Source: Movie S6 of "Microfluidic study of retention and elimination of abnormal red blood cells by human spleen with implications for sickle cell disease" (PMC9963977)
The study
The authors build an oxygen-controlled spleen-on-a-chip to study how red blood cells (RBCs) from healthy people and from patients with sickle cell disease (homozygous HbSS, "SS RBCs") interact with narrow slits and with macrophages. Low oxygen makes sickle haemoglobin polymerise, which can turn SS RBCs into stiff, pointed, sickled cells.

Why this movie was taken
It belongs to the macrophage-chip part. Human THP-1 macrophages are cultured on the floor of a microchannel and diluted SS blood is perfused over them under hypoxia, set through a gas channel above. The usual perfusion is about 0.1 mL/h; the text says flow was raised up to about 1 mL/h for the cell discussed with this movie. Single greyscale transmitted-light view, no fluorescent label, showing a macrophage and SS RBCs. No clock or scale bar is visible in the frames supplied; frame interval, playback speed and flow direction are not stated for this movie.

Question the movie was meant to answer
How does a sickled RBC in contact with a macrophage behave while fluid flows past them?

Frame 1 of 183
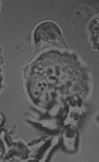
A THP-1 macrophage adherent to the channel floor stands in for the splenic red-pulp macrophages that hold, engulf and digest abnormal red cells. Its large, rounded body is packed with granules and vesicles, some clear and some dark. These are probably endosomes, lysosomes or lipid droplets, and without a label I cannot say whether any contain red-cell remains.

Sickle red cells sit on opposite sides of it. On one flank several narrow, pointed or angular cells overlap, partly out of focus, so contact with the macrophage is clearer than which cells are truly bound. On the other side a dark, dome-shaped body about as wide as a red cell reaches the macrophage through fine, straight, pointed strands. This is most likely a sickled red cell touching the macrophage with its spicules, drawn out as deoxygenated HbS polymerises into stiff fibres that push the membrane; strands of macrophage membrane reaching around it would be the alternative.

In other work, macrophages recognise damaged red cells through exposed phosphatidylserine, bound antibody or complement, and weakened CD47 "don't eat me" signalling. Here the test is mechanical: does contact resist the drag of flow, and does the sickled cell swing, slip, detach or get engulfed? At the start, the cells are in contact, but one frame cannot establish firm adhesion, and no completed engulfment is evident.

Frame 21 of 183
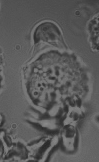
The macrophage and its attached sickle cells hold steady through this interval. The pointed cells on its flank keep the same angles and contacts, and none visibly swings, slides or comes away. This fits contacts strong enough to resist the drag acting on them, and stiff cells that keep their shape because HbS is probably still polymerised. It does not yet measure adhesion strength, because no passing cell shows how fast the fluid is moving, and some red cells may instead be stuck to the floor or wedged against one another.

The spiculed, dome-shaped cell keeps its distance from the macrophage and its strands neither lengthen nor shorten, so there is no sign of bonds yielding or of active engulfment there. The macrophage's vesicles also keep their arrangement, suggesting that the interval is short compared with cytoplasmic rearrangement, which in other macrophages usually takes seconds to minutes.

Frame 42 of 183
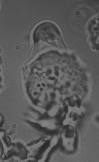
The macrophage and its sickle cells remain in a stable, load-bearing arrangement. The pointed cells on its flank and the elongated cell with the rounded dark end keep their contacts and angles, with no swing, slip or stepwise peeling. The spiculed cell on the opposite side is just as still. A cell held by one flexible tether would probably waver in unsteady flow, so this stillness suggests broad or multiple contacts, such as several spicules at once, or support from neighbouring cells and the floor. Weak or steady flow would look the same, so adhesion strength is still untested.

No membrane has advanced around the spiculed cell, and no phagocytic cup closes around any red cell. Small differences among the macrophage's clear vesicles are too slight to call trafficking or digestion. So far the movie shows retention without visible uptake. In other work, binding can precede engulfment by minutes, and rigid, elongated sickled cells may be harder to wrap, but this interval cannot tell delay from failure.

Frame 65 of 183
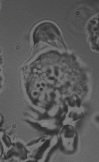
The macrophage and its sickled cells stay locked in the same arrangement while a cell races past them, the first direct sign that the fluid is moving fast. At frame 52, and in that frame alone, a faint, out-of-focus streak crosses the whole view beside the captured cluster, over the elongated cell with the dark, rounded end. It is most simply a cell carried in a plane away from the macrophage, travelling more than about three red-cell widths within one frame. The streak's axis runs along the macrophage's flank; its sense cannot be told from one frame, and without a frame interval it gives no speed.

The pointed cells, the elongated cell and the spiculed cell keep their outlines and contacts before and after it, with no swing, slip, detachment or uptake, and nothing here shows HbS polymer melting or a bond gradually yielding. Flow is therefore present while they hold, although fluid near the macrophage is probably slower than in the passing cell's plane, and the floor may share the load. Slight shifts in contrast among the macrophage's vesicles do not amount to directed transport. The spiculed cell's interior is mottled, as unevenly distributed haemoglobin would be.

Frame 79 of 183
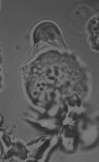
A cell carried by the fluid, probably a red cell, has reached the macrophage's cluster of sickle cells. It is absent until frame 77, enters as a smear, and within two frames is a blurred, rounded body beside the elongated cell with the dark end. Its leading edge advances about a quarter of a red-cell width in one frame and only about a tenth in the next, so it is braking as it meets the cluster, and it is far slower than the cell that streaked past earlier. It probably travels in slower fluid nearer the macrophage. The bound cells do not move as it arrives, which supports their being held against moving fluid, though without a frame interval neither speed nor drag can be calculated.

The newcomer is out of focus, so it probably lies at another height and may overlap the elongated cell without touching it. The darkening along that cell's side is therefore not evidence of deformation or new adhesion. Whether the newcomer is caught or merely passing is still open. In other work, sickle cells that stick to one another raise retention by macrophages, because captured cells can hold later ones (PMC10312537). The macrophage itself shows no visible response.

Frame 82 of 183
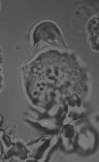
The newly arrived cell has slowed beside the macrophage's sickle-cell cluster instead of being swept straight past. It stops against the elongated cell with the dark end and comes into better focus at frames 80 and 81, showing a rounded rim and a fold-like internal line, so it has probably come to the captured cells' level. It then creeps along the elongated cell, slightly away from the macrophage, which suggests a loose hold, collision or slow local flow rather than firm capture.

The elongated cell seems to change, its dark end rounder and its pale interior narrowed on the side facing the newcomer, but only where the two cells overlap. Its opposite edge and its free tip do not shift, so the newcomer probably shades or refracts light across it rather than pushing it over. A stiff cell held firmly at its position would look like this; a slight roll hidden under the overlap cannot be excluded. The macrophage and its other attached cells hold still, with no uptake.

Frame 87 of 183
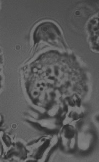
The newcomer stays beside the elongated sickle cell and turns in place rather than being carried on. Its fold-like internal line opens into a notch almost at once, changes little for a few frames, then gives way to a broad, squarer pale centre as its rim blurs. Its centre meanwhile moves only about a tenth of a cell width. A cell rocking or tilting against an obstacle in flow would look like this, as would one lifting slightly out of focus. It is being detained, but whether by adhesion, trapping or slack flow beside the cluster is unclear.

The elongated cell behaves as a fixed obstacle. Its outer edge and free tip keep their places, and its dark end stays put near the macrophage. The two pale strips that appear in its interior, separated by a dark line, alter with the newcomer's blurring rim, so they are more likely overlap than rolling. The other captured cells do not shift, and the macrophage extends no membrane toward either moving cell.

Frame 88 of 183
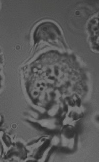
The newcomer's stay beside the elongated sickle cell ends abruptly. Within a single frame it leaves the outer side and moves about half a cell width across the elongated cell, so that its pale centre now shows in the gap toward the next sickled cell and its thick, blurred rim cuts across both free ends. So sudden a jump after several frames of turning in place fits flow pushing a loosely held cell past a snag and over or under its neighbour.

The elongated cell does not go with it. The edge the newcomer has just uncovered lies where it lay before the encounter, and the dark end keeps its place near the macrophage, so the cell was neither rolled broadside nor freed. The macrophage and the other captured cells do not move, so this is a fluid-driven passage, not active pulling or uptake.

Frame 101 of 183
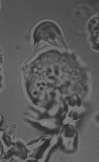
The newcomer is swept off and the elongated sickle cell is left exactly as it was before the encounter, still beside the macrophage. At frame 89 the newcomer's pale centre fills the gap between the elongated cell and the next sickled cell. By frame 90 it has gone from the cluster, and a faint, brief streak on the far side of the gap, away from where it entered, is probably the cell leaving with the flow. It was detained for about ten frames and then crossed the cluster, so its hold was weaker than that of the retained cells.

With the newcomer gone, the elongated cell's dark end, rim and pale tapering interior match their earlier appearance and position, and they stay still for the rest of the interval. The changes seen during the encounter were therefore overlap, not lasting rotation or deformation. A stiff cell held by firm adhesion would stay put in this way, although its neighbours or the floor may share the load. The macrophage shows no uptake.

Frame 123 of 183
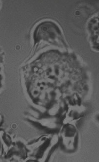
The elongated sickle cell stays in the same pose it held before and after its encounter, and the whole cluster is again at rest against the macrophage. Its dark end, curved rim and tapering pale interior hold their places throughout, with no further swing, slip or rebound; slight shading changes in the dark end accompany a slow, field-wide focus drift and are too small to count as rolling. There is no sign that the hold is progressively failing, though no other passing cell reveals the current flow.

The spiculed cell on the opposite side likewise keeps its distance from the macrophage and its pointed strands. The macrophage's vesicles keep their arrangement and no membrane advances around a red cell, so the movie still shows retention without visible uptake.

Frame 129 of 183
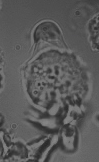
The macrophage and its sickle cells stay mechanically at rest; what changes is mainly the optical section through them. Late in the interval, contrast shifts together in the macrophage's vesicles, the dome-shaped spiculed cell and the other captured cells, with little change in their positions. This fits a small focus change better than simultaneous biological events. The elongated cell's dark end looks smaller and rounder, but its attachment and free end hold their places, so this is not evidence of rolling, HbS melting or loss of grip.

The new plane shows the spiculed cell's connection more clearly: its body divides on one side into straight, pointed strands directed at the macrophage's shoulder, and a straight edge runs down to the macrophage on the other. Stiff spicules formed over HbS fibre bundles would look like this. Several contacts spread along the macrophage would also resist swinging better than one. Macrophage membrane drawn up against the cell could contribute. Some vesicles switch from dark to bright-rimmed, as refractile droplets or vacuoles can through focus, so digestion or acidification cannot be inferred. Uptake remains unseen.

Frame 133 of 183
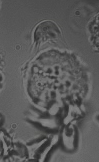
The macrophage still holds its sickle cells without visible movement, and a continuing focus change exposes more of how they may be joined. The vesicles, the spiculed cell and a neighbouring granular cell all change texture gradually and together while outlines keep their places, so this is a new optical level rather than a cell response.

At this level the elongated cell's dark end resolves into a rounded knob with a narrow neck pointing toward the macrophage, meeting a thin dark line that crosses the junction. The neck could be a small attachment site, a pointed tip of the sickled cell or a drawn-out membrane tether. It could equally be the edge of an overlapping cell.

The spiculed cell's connection now shows separate fine strands at its base, straight and tapering toward the macrophage, as spicules of a sickled cell would be; macrophage filopodia reaching the cell could look similar. Neither junction lengthens or closes around a cell, so there is no sign of uptake.

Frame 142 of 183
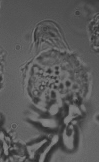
The macrophage keeps its grip on the sickle cells without visible movement or uptake, and a further small focus change, mostly over by mid-interval, reveals more of how one of them is built. The dome-shaped cell is now ribbed: fine parallel ridges run through its lower half and continue as straight, pointed projections toward the macrophage's shoulder, while its outer edge runs straight to the macrophage. Ridges that line up with the projections fit aligned bundles of HbS polymer pushing the membrane into spicules, so a sickled red cell held by its spicules is the most likely reading. A macrophage veil with actin ribs, or a red cell draped in one, remains possible without a label.

Several vesicles sharpen into bright-centred, dark-rimmed spheres without changing place, as lipid droplets or vacuoles do when brought into focus, so they are not newly formed phagosomes.

The elongated sickle cell's dark knob narrows to a comma shape beside a pale loop, while its outline and junction stay put. This weakens my tether reading: the knob and neck may instead be a fold or dimple in the stiff cell, or an overlapping edge.

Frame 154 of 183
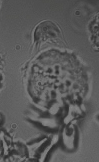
The macrophage keeps its sickle cells in place throughout, with no swing, slip, detachment or engulfing membrane. The cluster is essentially unchanged until about frame 151; over the last four frames or so the macrophage's vesicles, the spiculed cell and a neighbouring granular cell change texture together while keeping their positions. Another focus shift explains this better than a coordinated cell response.

The elongated cell's dark comma broadens back toward a rounded knob while its outline and junction stay fixed. Because this shape follows focus, it is probably a stable feature with depth, such as a dimple, a fold or an overlapping edge, and it says nothing about HbS polymer growing or melting. The spiculed cell's ridges and outer edge fade without its base shortening, so neither spicule loss nor retraction is visible; fine projections partly leaving focus would look like this. With no passing cell to reveal the flow, this is again retention, not a new test of adhesion strength.

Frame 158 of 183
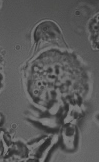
The macrophage still holds its sickle cells, with no slip, detachment or uptake; the optical level through them continues to change. A ringed vesicle sharpens near the macrophage's lower flank over about three frames without travelling there, while the neighbouring granular cell changes texture too. It is therefore probably an existing droplet or vacuole coming into focus, not a new phagosome.

The elongated cell's dark knob broadens into a squarer patch, and its neck merges into a dark band across the end facing the macrophage, while the cell's outline and position hold. A neck that disappears with focus weakens the tether reading further. The fine dark line across the junction is probably a separate edge or fold, so what actually holds this cell remains unresolved.

The spiculed cell's side margins, faint earlier, now run as crisp, nearly straight lines to the macrophage's shoulder. The projections have therefore persisted through the focus change, as stiff, polymer-filled spicules should, and the cell has not pulled away; whether they bear tension is not measured.

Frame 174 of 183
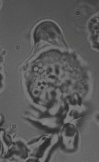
The macrophage keeps all its sickle cells through this interval, with no swing, slip, detachment or uptake. What changes is again the optical level, which settles over the first few frames and then shifts slightly once more near the end: the ringed vesicle near the lower flank turns darker-centred without moving, as a droplet or vacuole does through focus, so this is not digestion or acidification.

The elongated cell's squarish dark patch broadens into a cap beneath a continuous curved rim at the end facing the macrophage, while its free end stays put. The cap and rim resemble those seen before the newcomer arrived and before the large focus changes, so they are probably fixed features of a stiff cell, such as a concavity or thicker haemoglobin, or an overlapping neighbour. The fine line across the junction persists even though the neck has vanished, so it is a separate structure; whether it bears load is untested.

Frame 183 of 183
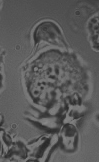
The macrophage ends the movie still in contact with its sickle cells, and over this interval nothing swings, slips, detaches or is engulfed. Focus is now nearly steady, with only slight texture changes in the neighbouring granular cell, and the elongated cell's dark cap and curved rim barely change. That supports reading its earlier shape changes as optical depth through a stiff, stationary cell rather than HbS polymer growing or melting. The spiculed cell's projections and the ringed vesicle also keep their places.

Overall, flow showed itself twice: one cell streaked past the cluster in a single frame, and a second lingered beside the elongated cell, crossed it and left. The captured cells stayed where they were both times, and the elongated cell looked the same afterwards. Their hold survived that disturbance, although the bond, any floor support and the drag remain unmeasured. In other work, sickle cells under hypoxia stay on such macrophages to flow speeds above about 2,500 µm/s, against about 1,000 µm/s with oxygen (PMC10752522), so firm retention is the expected behaviour. The macrophage retains sickle cells here without visible uptake; in other work, engulfment can follow binding by minutes, so the movie may simply end too early to show it.

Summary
The THP-1 macrophage retains deoxygenated sickle red cells by surface contact, whose molecules are not identified here. One, most likely a dome-shaped sickled cell, touches it with several straight, pointed spicules; others overlap on the opposite flank. Stiff HbS polymer probably keeps them pointed. Times are frame numbers, because the frame interval is unknown. The cells do not visibly move on the macrophage at any time. At frame 52 a cell streaks past the cluster within a single frame. At frame 77 another cell, probably a red cell, enters, slows and turns beside an elongated sickle cell through frame 87. At frame 88 it jumps across that cell, and by frame 90 it has been swept off, leaving the elongated cell as it was before. Large changes in the vesicles, the spiculed cell and the elongated cell from about frame 124 follow focus. The macrophage retains its sickle cells throughout, without visible uptake.

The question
Largely answered in kind, not in strength. While fluid flows past, the sickled cells in contact with the macrophage stay put: they do not swing, slip, detach or get engulfed. The spiculed cell keeps its distance from the macrophage and its projections, and the elongated cell keeps its place through a direct encounter (frames 77–89) and looks the same at frame 90. This fits firm adhesion at several points by stiff cells. In related work, hypoxic sickle cells resist faster flow on macrophages than oxygenated ones (PMC10752522). The movie cannot give adhesion strength, because drag and any increase in flow cannot be read, and the floor or neighbouring cells may share the load.

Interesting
1. Spicules may act as several anchors. The dome-shaped cell's ridges line up with straight projections that reach the macrophage (clearest near frame 142), which suggests that HbS fibre bundles create the contact sites. Confidence is moderate, because macrophage membrane could look similar. Label red-cell membrane, macrophage membrane and F-actin separately, then reoxygenate and see whether the projections and the hold are lost together.

2. Captured cells may slow later arrivals. The newcomer is detained for about ten frames, while another cell crosses the whole view within one frame at frame 52. Weak red-cell adhesion, trapping or slower fluid near the macrophage could each explain this, and it might build clusters. The delay is clear but its cause is not, and it is one event. Compare dwell times beside bare macrophages, cell-laden macrophages and inert obstacles at the same height.

3. The elongated cell shows no measurable lasting displacement although the newcomer pressed on or overlapped it. This suggests a broad or multiple hold rather than a single flexible tether, which should let the cell swing. Confidence is low to moderate, because true contact between the two is not proven and the floor may help. Fast z-stacks with labelled membranes, and stepwise increases in flow, would separate these.

